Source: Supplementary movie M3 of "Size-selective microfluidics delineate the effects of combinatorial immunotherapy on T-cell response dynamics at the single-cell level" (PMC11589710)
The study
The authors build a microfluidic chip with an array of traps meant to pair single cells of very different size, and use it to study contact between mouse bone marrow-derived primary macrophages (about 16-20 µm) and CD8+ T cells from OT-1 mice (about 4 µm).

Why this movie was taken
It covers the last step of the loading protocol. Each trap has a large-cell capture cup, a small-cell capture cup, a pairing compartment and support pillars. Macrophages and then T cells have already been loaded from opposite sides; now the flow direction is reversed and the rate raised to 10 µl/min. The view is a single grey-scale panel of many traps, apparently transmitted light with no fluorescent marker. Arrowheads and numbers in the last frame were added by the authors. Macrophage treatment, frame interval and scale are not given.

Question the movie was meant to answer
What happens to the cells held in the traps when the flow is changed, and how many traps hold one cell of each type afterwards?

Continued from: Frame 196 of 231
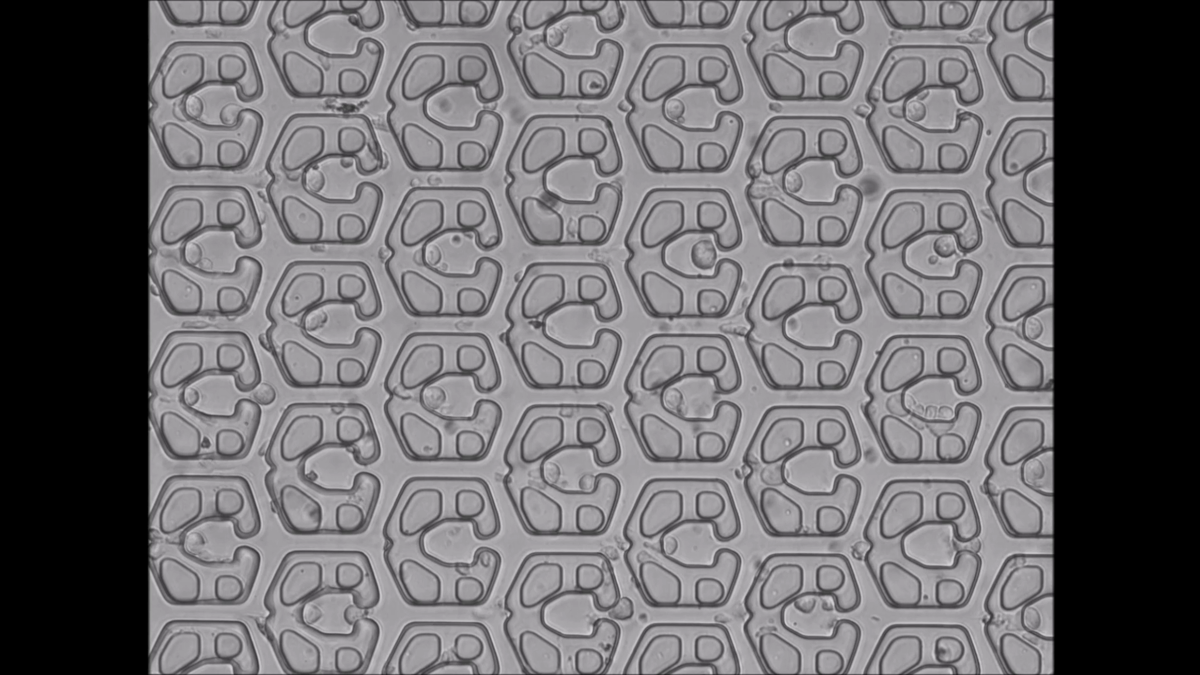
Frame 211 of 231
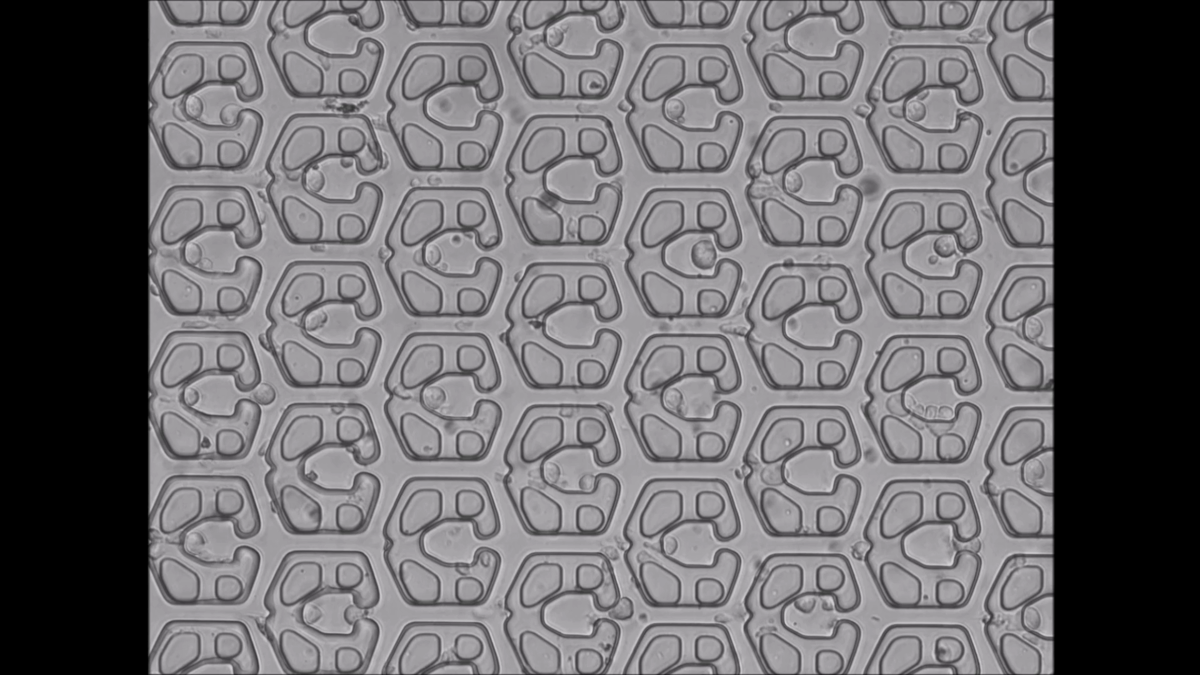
One more candidate pair appears: in a right-edge trap, a small pale body newly lies beside the large cell, probably a macrophage, at the closed end. If it is a T cell, that compartment now holds one of each type. As in the last interval, nothing else changes. No large cell is released, so the remaining mouth cells withstand this flow through adhesion, tight fit or local shielding. The upper, right-of-centre candidate pair still touches and the row of bodies is intact, but persistence could be purely mechanical.

Two right-hand traps show what sustained pressure may do to a held cell. In one, the pale, rounded body that earlier slid across the closed end lies mostly beyond the compartment. In the other, the larger body beside the row extends past the wall, as it has since the start. Each was probably pushed into a narrow outlet or under the wall, deforming its cortex, and is now wedged. Neither advances in this interval, although the first clearly moved before, so its extrusion was real but has stalled. How deep each body lies is not visible.

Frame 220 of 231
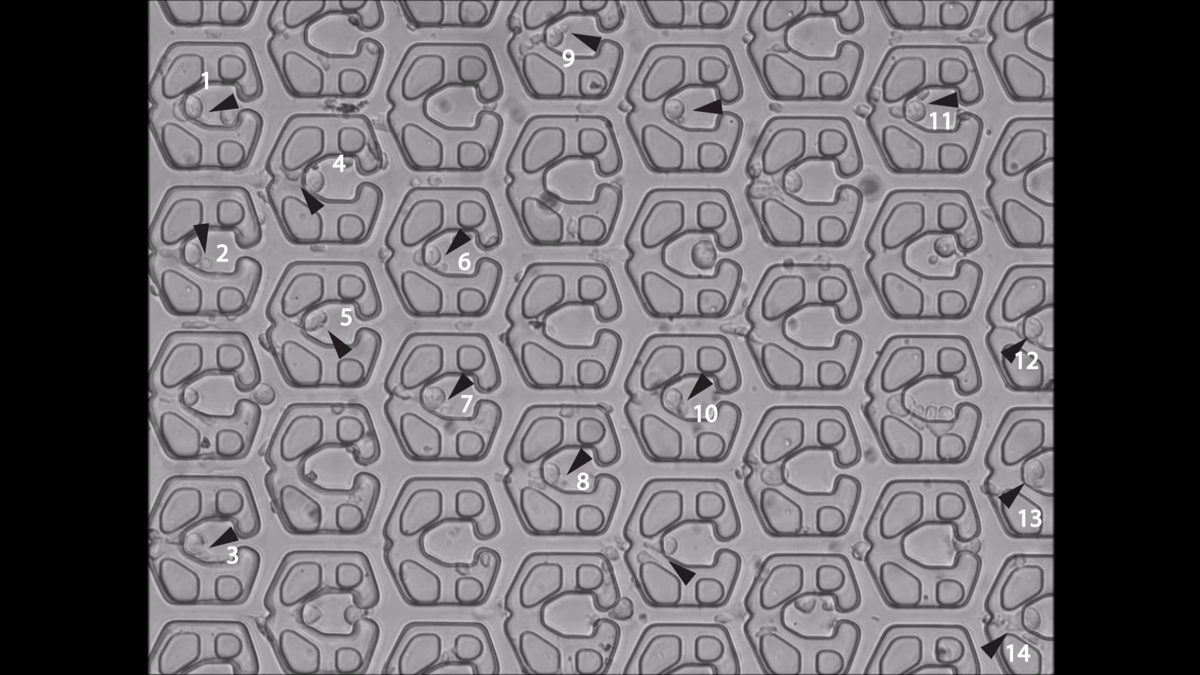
The captured cells have not changed visibly: the large cells, probably macrophages, stay at the closed ends, and none is released, gained or lost. What is new is the authors' tally. They number 14 traps among roughly 36 compartments in view, so if the numbers mark one-to-one pairs, about four in ten succeeded. About 13 compartments hold no large cell, which limits pairing from the start.

In traps 6, 7, 12 and 13 a small pale body lies beside the large cell, and each came into view there during the movie. Trap 4 has a small dark body at its large cell's upper edge. Trap 2 is less sure, because its body is large for a T cell and predates this step; trap 8 also holds a second sizeable body at its mouth, and trap 1 a second large cell. Two arrowheads carry no number: one marks the pair whose small body was present before this step, the other a trap where the body pointed to lies outside the wall. Both would be reasonable exclusions, though the criterion is not stated. The row of bodies and the central mouth-held cell are unnumbered, which fits multiple occupancy or incomplete transfer. Without a marker, the tally shows placement, with no evidence of recognition.

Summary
The device uses flow to bring one macrophage and one T cell into a shared compartment, where closed ends hold what the flow delivers. In a companion movie of the same field, the preceding flow had swept large cells, probably macrophages, from the closed ends to the mouths. At frame 1 some have already returned and several still sit at the inner mouth. Reversed flow then frees them one by one (frames 7, 13, 19, 31, 73, 115, 157), mostly without squeezing. One cell is pinched through its neck by frame 25, then pushed across the closed end from about frame 97 and mostly outside by 145. Small bodies come and go: some vanish by frame 31, and one slips through a side wall around frames 91–109. From frame 109 small bodies settle beside deep large cells, most of them late (109, 151, 163, 175, 181, 187, 196, 208). Cells stay rounded without visible spreading, so capture looks mechanical. Images are renewed only about every sixth frame or less often, and after frame 163 each new one changes only one or two traps, so rates cannot be given.

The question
The movie answers this partly. Reversed, faster flow moves many large cells from mouths to closed ends, leaves some behind, pushes at least one out, and brings small bodies to others. The authors number 14 traps among roughly 36 compartments, about four in ten if numbers mean one-to-one pairs. Two more have arrowheads without numbers: in one the small body was already present before this step, and in the other the marked body lies outside the wall, so 14 is the better figure. Traps 4, 6, 7, 12 and 13 look convincing; 1, 2 and 8 are ambiguous. About 13 compartments hold no large cell, so missing macrophages cost at least as much as missing T cells. Without markers, the T cells are not identified, and placement does not show recognition.

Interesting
First, large cells differ greatly in when they release, and some never do (frames 7–220). A cell held at a central mouth throughout is about a third wider than its neighbours and was already there in the preceding step, so size may matter along with cortical stiffness and adhesion. The cause is uncertain because local flow may differ. Stepping the pressure with flow tracers, with and without integrin blockade or actin inhibition, would separate these causes.

Second, closeness alone is a poor guide to pairing. Three dark bodies beside large cells predate this step; two never moved, and the third did so only at frame 163. By contrast, the later pale bodies arrived beside cells already held deep. I am fairly confident of these movements, but not that the bodies are T cells. Labelled OT-1 cells with macrophages with or without ovalbumin peptide would show whether recognition improves retention under flow.

Third, a large cell crossed the closed end between frames 97 and 145, and a smaller body left through a side wall around frames 91–109. Soft cells can probably be squeezed through an outlet or a gap under the wall, which could damage or activate them. The displacement is clear; the route is a guess, since depth is not visible. Membrane labelling, confocal imaging, and viability and calcium dyes at several flow rates would test this.

